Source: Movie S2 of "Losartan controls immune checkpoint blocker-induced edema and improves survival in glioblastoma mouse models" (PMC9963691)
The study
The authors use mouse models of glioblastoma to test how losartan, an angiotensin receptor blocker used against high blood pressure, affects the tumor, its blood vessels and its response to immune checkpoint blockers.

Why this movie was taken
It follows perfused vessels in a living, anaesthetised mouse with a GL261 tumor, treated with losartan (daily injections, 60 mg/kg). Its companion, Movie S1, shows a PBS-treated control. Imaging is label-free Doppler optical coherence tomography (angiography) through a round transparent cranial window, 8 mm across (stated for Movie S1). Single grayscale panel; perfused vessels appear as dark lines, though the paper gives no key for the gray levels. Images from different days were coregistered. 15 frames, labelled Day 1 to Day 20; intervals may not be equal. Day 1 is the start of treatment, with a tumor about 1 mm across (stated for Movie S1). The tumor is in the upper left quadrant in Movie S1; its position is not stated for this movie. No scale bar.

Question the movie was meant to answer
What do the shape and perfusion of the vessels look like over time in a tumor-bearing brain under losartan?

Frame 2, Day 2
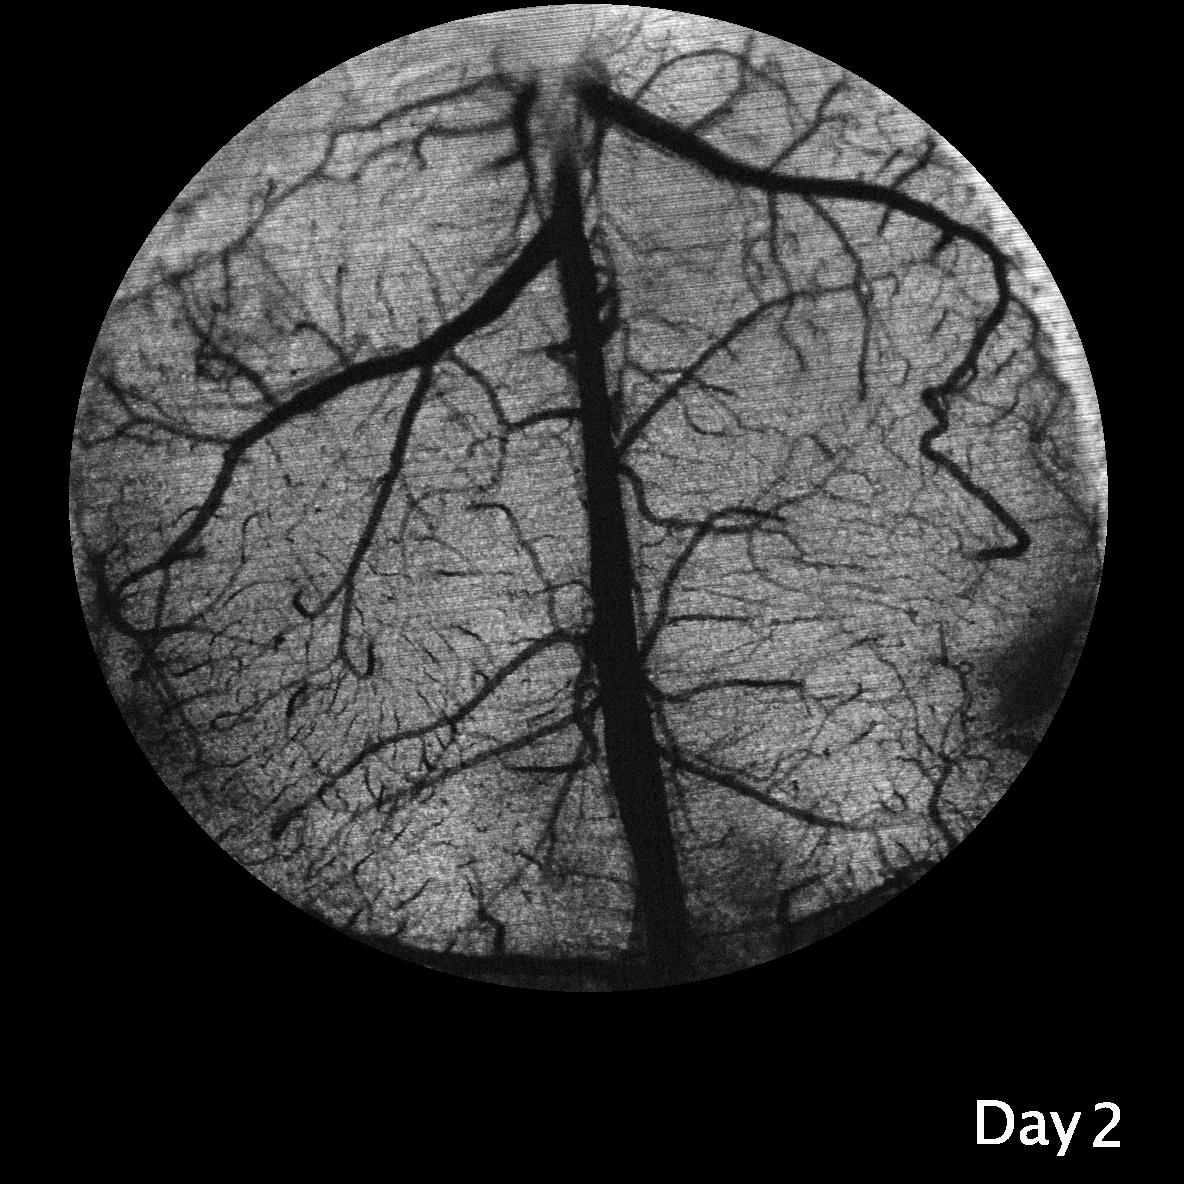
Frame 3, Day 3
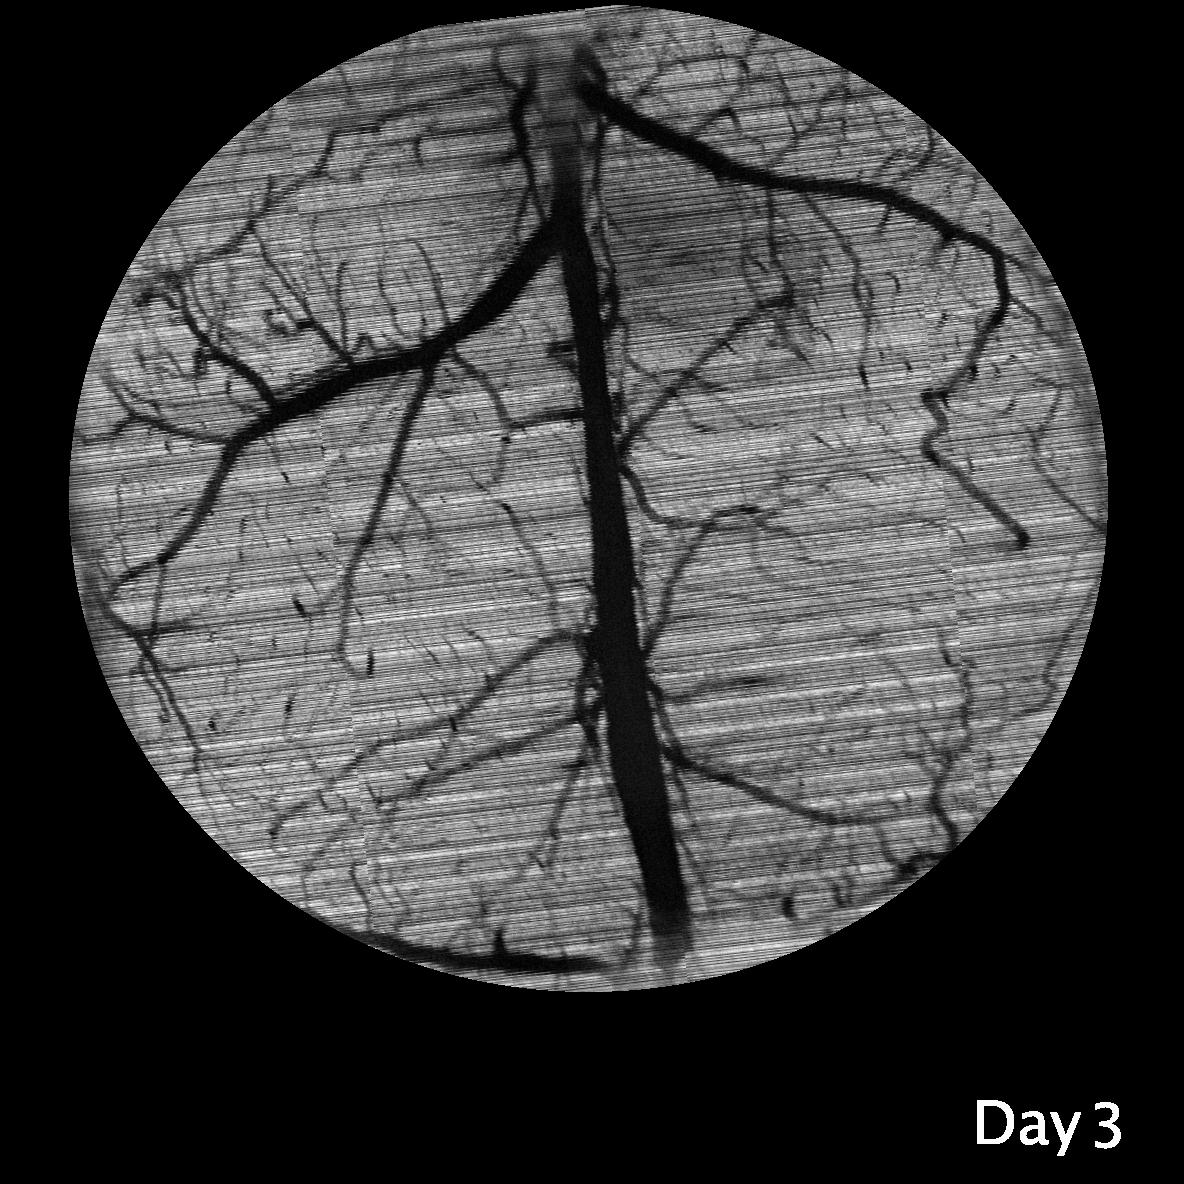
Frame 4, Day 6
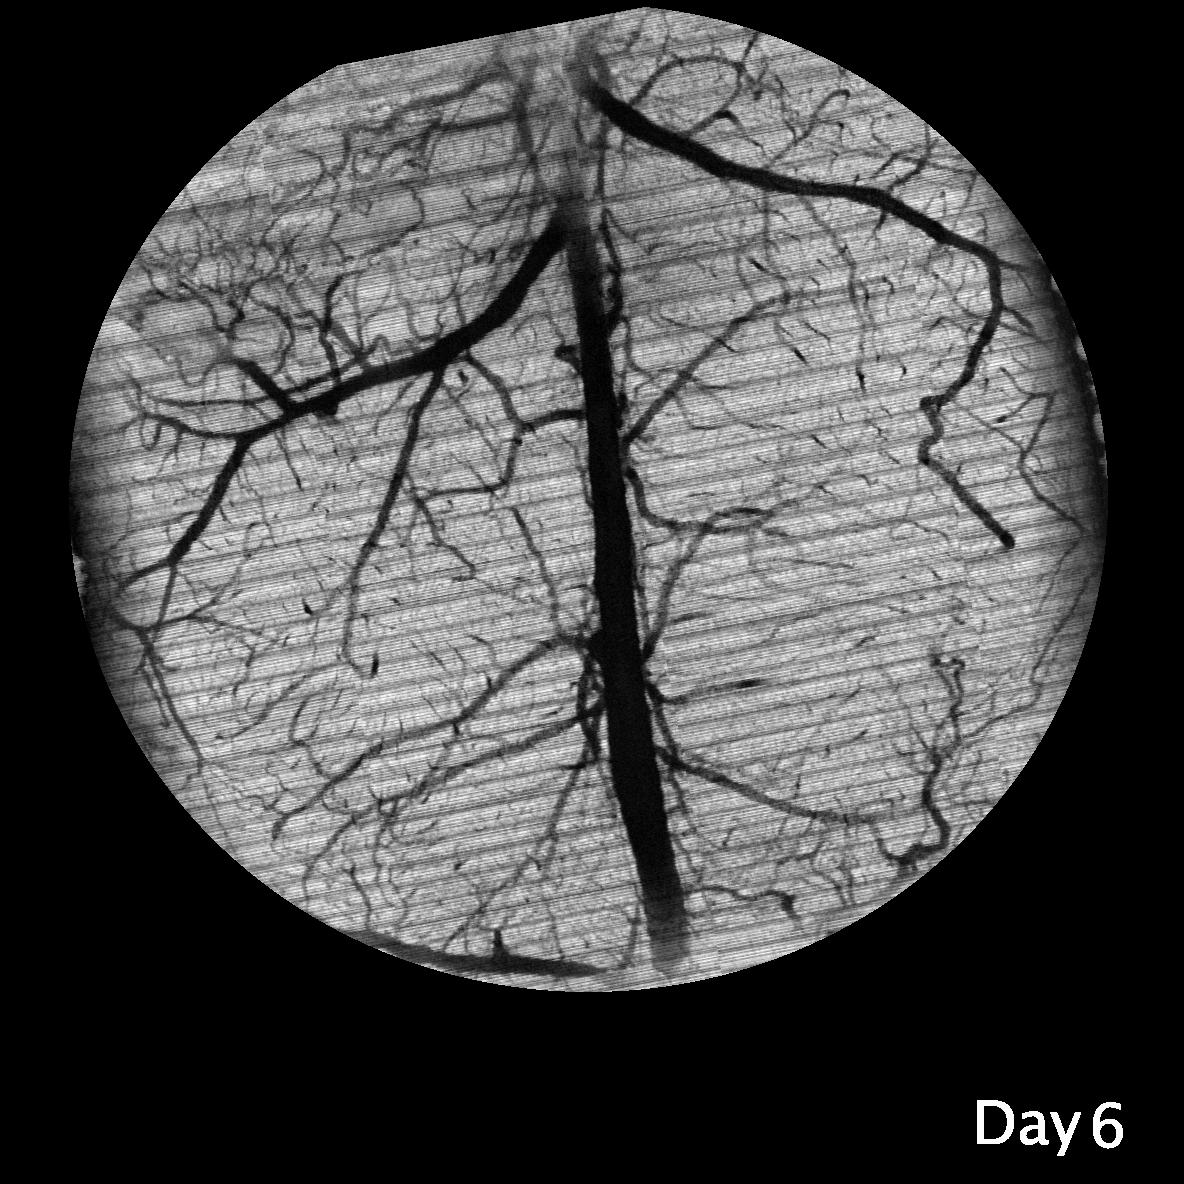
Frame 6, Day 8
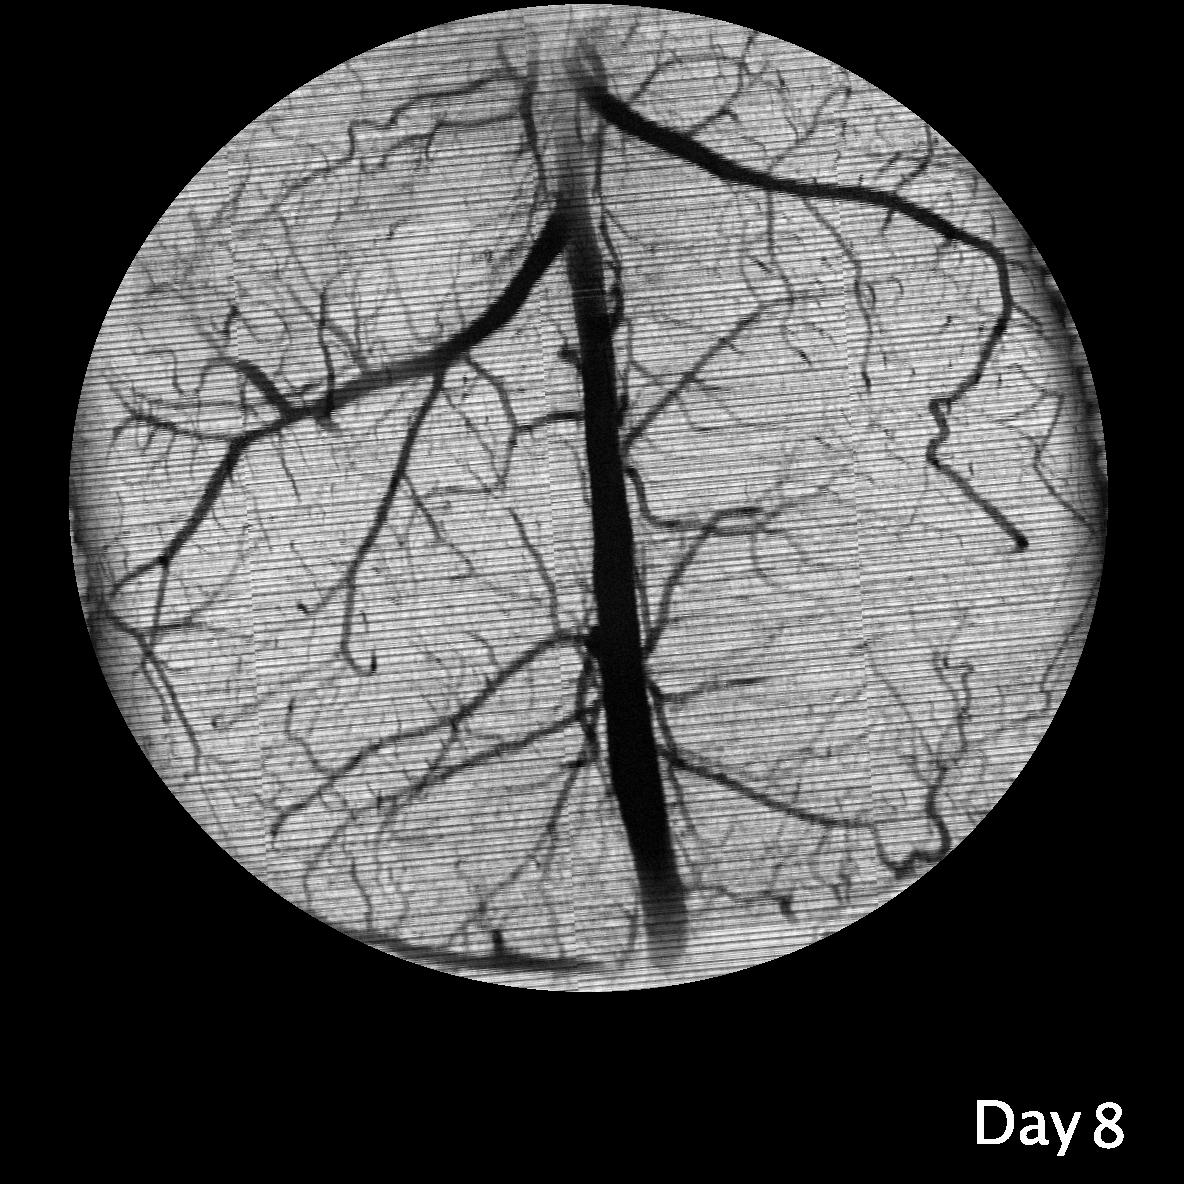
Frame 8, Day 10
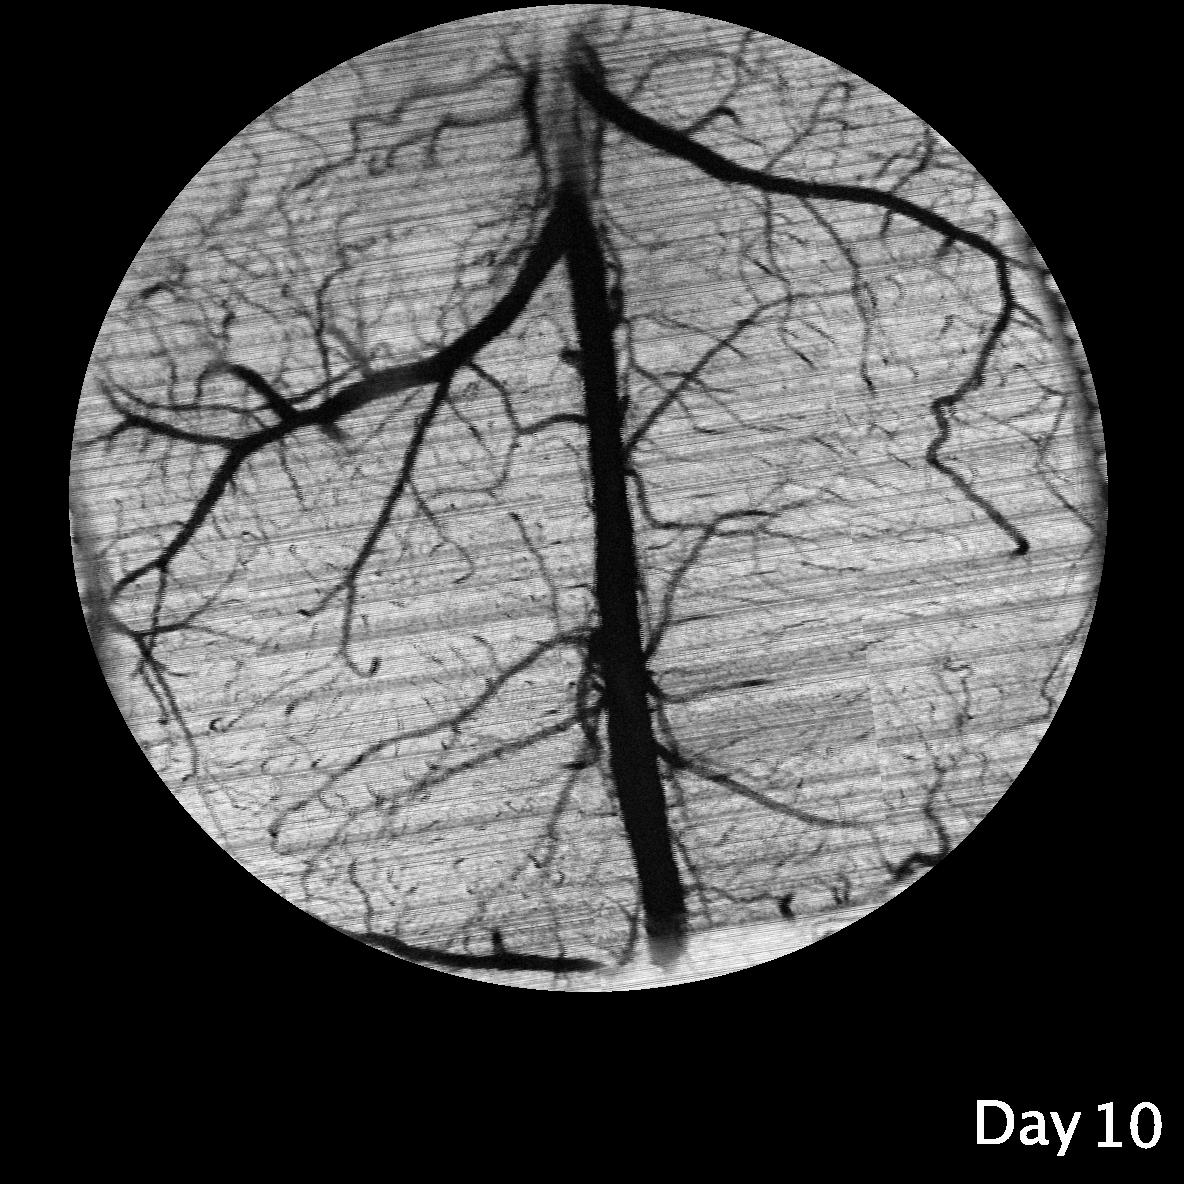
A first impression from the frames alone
A venous branch appears, lengthens and closes a loop, and the gain holds when similar-looking imaging days are compared. Seen: no thick branch is visible on Day 2. A bud is present on Day 6, a thick blunt branch on Day 11, a near-connection on Day 18 and a clear junction on Day 20. Days 2, 11, 18, 19 and 20 share an imaging state: lateral dark patch in the opposite cortex, visible transverse sinus and many fine streaks. The branch looks strongest in that state, so depth inflates its apparent thickness, but its absence on Day 2 argues that depth alone did not create it. The bud precedes the first paling of the vein on Day 8. It meets the tributary near an older side branch, so it could be a small pre-existing connection that widened. Inference: a collateral recruited by high tumor outflow, or by pressure not yet visible as paling, could keep blood draining from a compressed bed. Flow direction is unknown.

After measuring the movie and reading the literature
A bypass vein seems to widen beside tumor
In one losartan-treated mouse, a wide vessel absent on days 1-3 links the big vein draining the tumor side to its neighbor by day 20, apparently by widening of a faint older vessel, although a deep vein coming into view cannot be ruled out.

Blood leaving the cortex around a growing tumor needs an open vein. In this one losartan-treated mouse, a large vein on the tumor side gains a wide link to its caudal tributary. It is not visible as a thick branch in 3 of 3 frames of Days 1-3. It is a stub on Day 6, a blunt branch on Day 11, and reaches the tributary evenly dark on Day 20. The observation is confirmed, for one branch in one movie.

Three tests cannot be run here: whether the vessels join in depth, which way blood flows, and whether a wide vein lay deeper on Days 1-3. One test came out against the reading: on Days 1-3 no thin predecessor was found on the tributary half of the path (51% of random lines score as high). On the root half there was one, equalled by only 3.3% of random lines, clearest on Day 1.

The strongest support for a real junction is the tributary. Contrast above minus below the meeting point is near zero on Days 6-9, 0.14 on Days 13-14 and 0.25-0.37 on Days 18-20. Two control veins measured likewise on Days 18-20 stay between -0.07 and +0.05. The drop is sharpest within 5 px of the meeting point on Days 18 and 19, but 27 px below it on Day 20. The upper tributary did not widen, which is odd if it receives a wider branch.

Widening of an old connection is my best reading, about 60%. The main rival, 25-30%, is a deeper wide vein coming into the projected depth from root to tip. It explains the constant width, the blunt end, and the jump in reach from Day 19 to Day 20. A crossing without joining is also possible, since the branch lines up with an old side branch.

Cause is untested. The bud precedes visible paling of the large vein, and that vein is dark again on Day 20, so lasting occlusion is not shown. In the PBS movie no new link was seen by eye, but an existing medial vein widened from about 10 to 17 px. Host veins near tumor can thus widen without the drug; with one mouse per arm nothing can be said about losartan.

The paper does not report the branch in its text, Fig. 3 or the supplement text. Venous detours around tumors are known in patients, and tumors enlarge host veins. What is left as new is the day-by-day view of one link beside a mouse glioma: a new case of a known kind.

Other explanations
1) Unmasking (about 25-30%): a wide vein already present deeper enters the projected slab from root to tip as tumor growth lifts or tilts the cortex. For: constant width, blunt end, state dependence; superficial veins pale elsewhere (L2 0.82 Day 1 to 0.37 Day 20; R2 0.71 to 0.55). Against: absent on Day 2 in a partly similar state; faint surface predecessor; change in the tributary at the meeting point that 2 control veins do not show. Not excluded. 2) Crossing without joining (about 10%, overlaps with 1): the branch lines up with an old side branch, giving an X on Days 18-20. Against: tributary change near the X on 2 of 3 late days; on Day 20 it is more gradual. A local tilt could also produce it. 3) De novo vein sprouting (under 5%): not needed. 4) Registration, display or splice artefact (under 3%): tissue-locked in 12 of 12 frames. Driver: lasting occlusion of the main vein is not shown, as it is dark again on Day 20 (0.82), and the Day 6 bud precedes its visible paling (0.89 Day 6, 0.73 Day 8).

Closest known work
Nearest: PMC11315756 (opened in passages): 20 patients with tumors invading the superior sagittal sinus; end-to-end cortical vein anastomosis in 35%, cortical venous detour in 2. Same: tumor-related rerouting through cortical veins. Differs: human, single-time angiography, sinus occlusion. PMC3484269 (opened in passages): review; tumors and VEGF-A enlarge existing veins into draining veins. Same: host vein widening, as also seen here in the PBS mouse. Differs: no bypass loop followed over days in the brain. PMC4332216 (opened in passages): pruning and flow-linked diameter change of neonatal mouse pial vessels by serial two-photon; differs: development, no tumor. PMC11526934 (opened in passages): pial arteries and veins after stroke; no tumor. PMC8301421 (abstract only): rat sagittal sinus occlusion with vascular recruitment. Left as new: only the day-by-day view of one such link appearing beside a mouse glioma. All 10 searches were used and matched title and abstract words only, so absence is weakly supported.

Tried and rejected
Growth rate from visible length: rejected, state-driven jump Day 19-20. Fixed-slope above/below measure lost the vessel from Day 14; replaced by a tracked path. Predecessor on the tributary half: tested, not found. Predecessor in single frames of Days 2-3: weak. Side branch beyond the junction: 8.0 px Day 1, 9.0 px Day 20, no clear widening. Tributary widening above the junction: not found. Sharp step exactly at the junction: held on Days 18 and 19, not Day 20; on Days 7-9 the largest drop was 0.09-0.15 at 23-31 px, which sets the noise. Control segments in a check and R1/L3 in a check had too little contrast. Left-patch registration failed from Day 12 and was not used. Control-vein registration is weaker late (r 0.48-0.64 on Days 18-20).

